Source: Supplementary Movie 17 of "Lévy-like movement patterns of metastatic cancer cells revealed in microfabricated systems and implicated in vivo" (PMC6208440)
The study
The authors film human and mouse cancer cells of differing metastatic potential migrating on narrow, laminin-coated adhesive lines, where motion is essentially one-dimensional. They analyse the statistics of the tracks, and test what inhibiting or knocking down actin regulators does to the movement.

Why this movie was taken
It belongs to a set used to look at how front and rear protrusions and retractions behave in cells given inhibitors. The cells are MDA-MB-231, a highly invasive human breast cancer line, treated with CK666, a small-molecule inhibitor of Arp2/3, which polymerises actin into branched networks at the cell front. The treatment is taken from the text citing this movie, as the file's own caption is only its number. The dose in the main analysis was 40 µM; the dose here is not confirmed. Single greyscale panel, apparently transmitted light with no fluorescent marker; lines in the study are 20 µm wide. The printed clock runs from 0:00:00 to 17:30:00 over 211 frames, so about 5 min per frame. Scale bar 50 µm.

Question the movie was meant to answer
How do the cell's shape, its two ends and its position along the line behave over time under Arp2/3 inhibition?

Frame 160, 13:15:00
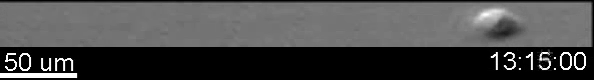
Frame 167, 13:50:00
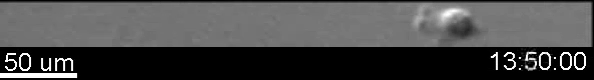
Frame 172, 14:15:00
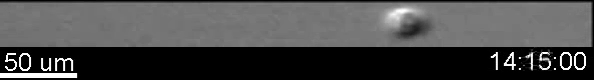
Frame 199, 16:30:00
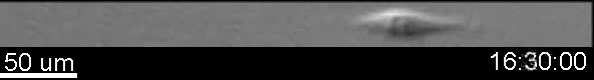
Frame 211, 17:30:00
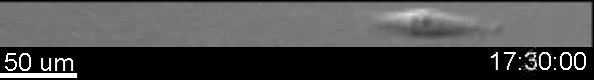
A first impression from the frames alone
Late switch from compact, fast shuttling to a long, slow spindle. The frames show the cell going from about 32 µm at 14:15 to over 70 µm by 16:30. After that its nuclear region moves only about 0.3 µm/min without large reversals, although it had turned round about 40 times between 1:40 and 13:05. The drug condition did not knowingly change, so the background does not explain a second motility state in the same cell. Inference: both ends may have built lasting adhesions, or contractility, cell-cycle stage or drug activity may have changed. This is one cell and the film stops soon after the switch.

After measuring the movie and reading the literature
Drugged cancer cell ends long, slow and spindle-shaped
In the last two hours or so of a 17.5-hour film, one breast cancer cell given an Arp2/3 blocker stretched to about one and a half times its usual length and almost stopped travelling; the change was gradual, its cause is untested, and none of three other cells made the same late change.

What cannot be tested comes first: the film has one cell and no marker, so neither the cause nor any dependence on the drug can be settled here.

The late change itself is real. For most of the film this CK666-treated breast cancer cell is about 44-51 µm long and moves 1.6-2.3 µm/min between frames. From about 14:50 it slows, and from about 15:35 it is clearly longer: 71 and then 80 µm, with the body at 0.45 and then 0.33 µm/min. No earlier two-hour stretch was as long or as slow. The spindle is plain by eye.

Two details need softening. The starting length comes from an unusually short frame, so the rise is about one and a half fold. And the 'switch' may be a ramp: a steady rise fits slightly better than a step, while a two-component length distribution is mildly preferred. Reversals continue and mainly shrink; large ones were even a little more frequent in frames 173-199 before becoming rare.

None of the three other cells opened repeats it. Two of the three have a slow, elongated phase. The untreated cell of Movie 16 spends its first five hours at 63 µm and 0.31 µm/min, but it is broad rather than spindle-shaped and may still be settling after plating. The CK666 cell of Movie 9 is spread and nearly stationary for about 11 hours, then shortens and stays slow. Movie 18's cell is long early and only slightly slower. Length does not set speed in general: the control also runs fast while long.

The paper describes CK666 cells as compact in most frames and without elongated tails, and its two 250-minute montages at 40 µM fit that. They do not show the late spindle, and the track and speed plots carry no cell length. The late speed lies near the published CK666 mean of 0.57 µm/min; this cell's earlier shuttling is the faster outlier, allowing for different frame intervals and tracking.

The nearest paper I opened, PMC12176162, follows about 2,000 MDA-MB-231 cells on lanes and finds motile, oscillating and spread behaviour without CK666. I therefore favour, at about 55%, an ordinary move into a spread phase, here seen once under CK666. Waning drug or compensation, cell cycle and poor condition remain open. The decisive test is length and speed in many treated and vehicle-treated cells over 24-48 h, with and without drug renewal.

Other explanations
1. Drug-related slow change - waning CK666 or compensation by other actin nucleators (about 25%). For: late onset; the legend gives elongated tails to controls and not to most CK666 frames; and no untreated cell seen here makes this transition. Against: waning would be expected to restore fast persistent runs, but speed fell; S9, also CK666, changes from long to short. Long-term Arp3 loss raises FMNL2/3 and spreading (PMC7882613), over days and in fibroblasts. No dosing or renewal record found.

2. Cell-cycle stage (about 10%). For: late in a 17.5-h film. Against: cells normally round at mitosis (established knowledge); the film ends first. No marker.

3. Deteriorating condition, photodamage or a local lane defect (about 8%). For: speed falls steadily, and peak body contrast falls from about 42 (frames 101-172) to 30, though it was also 29 in frames 21-60 and flattening would do this. Against: both ends still move, and the cell crossed the same stretch quickly earlier. Lanes are invisible.

4. Measurement artefact (about 2%). Against: three thresholds agree and the spindle is plain by eye.

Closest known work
PMC12176162 (opened in passages): about 2,000 MDA-MB-231 24-h tracks on 1D fibronectin lanes. Same: motile and spread cells in one population; front/back lengths oscillate; one moving cell's protrusions oscillate for hours and are steady after about 12 h; state transitions and multistability are discussed, citing earlier work. Different: fibronectin, no CK666 (latrunculin A and Y-27632 instead). In the passages read, neither displayed cell is described as going from motile to spread. The primary multistability paper (its ref. 13) was not found by search and not read.

PMC7407199 (opened in passages): without the WAVE complex, about 30% of mouse fibroblasts are elongated. Different: genetic loss, 2D, no within-cell switch.

PMC7882613 (opened in passages): Arp3-deleted fibroblasts spread more and keep near-normal speed with poor directionality. Different: days-long deletion, 2D.

PMC4802415 (abstract only): Rac1/RhoA bistability and motility switches in MDA-MB-231 under PAK inhibition; a lead only.

Left as new: one CK666-treated cell going from motile to spread late on a laminin line.

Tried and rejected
Repeated or spliced frames: none. Threshold dependence: lengths shift, trend stays. Frame 172 as baseline: a short frame. Sharp step: not favoured over a ramp, though BIC mildly prefers two components. Energy-width length: failed from edge artefacts, widths discarded. 'Long equals slow' as a rule: contradicted by S16, weak in S18, not borne out in S9. S9 has no scale bar, so it is kept in pixels; it is another substrate and imaging mode. Nine literature searches found no within-cell late switch under CK666 on lanes; search covers titles and abstracts, so absence is weak.

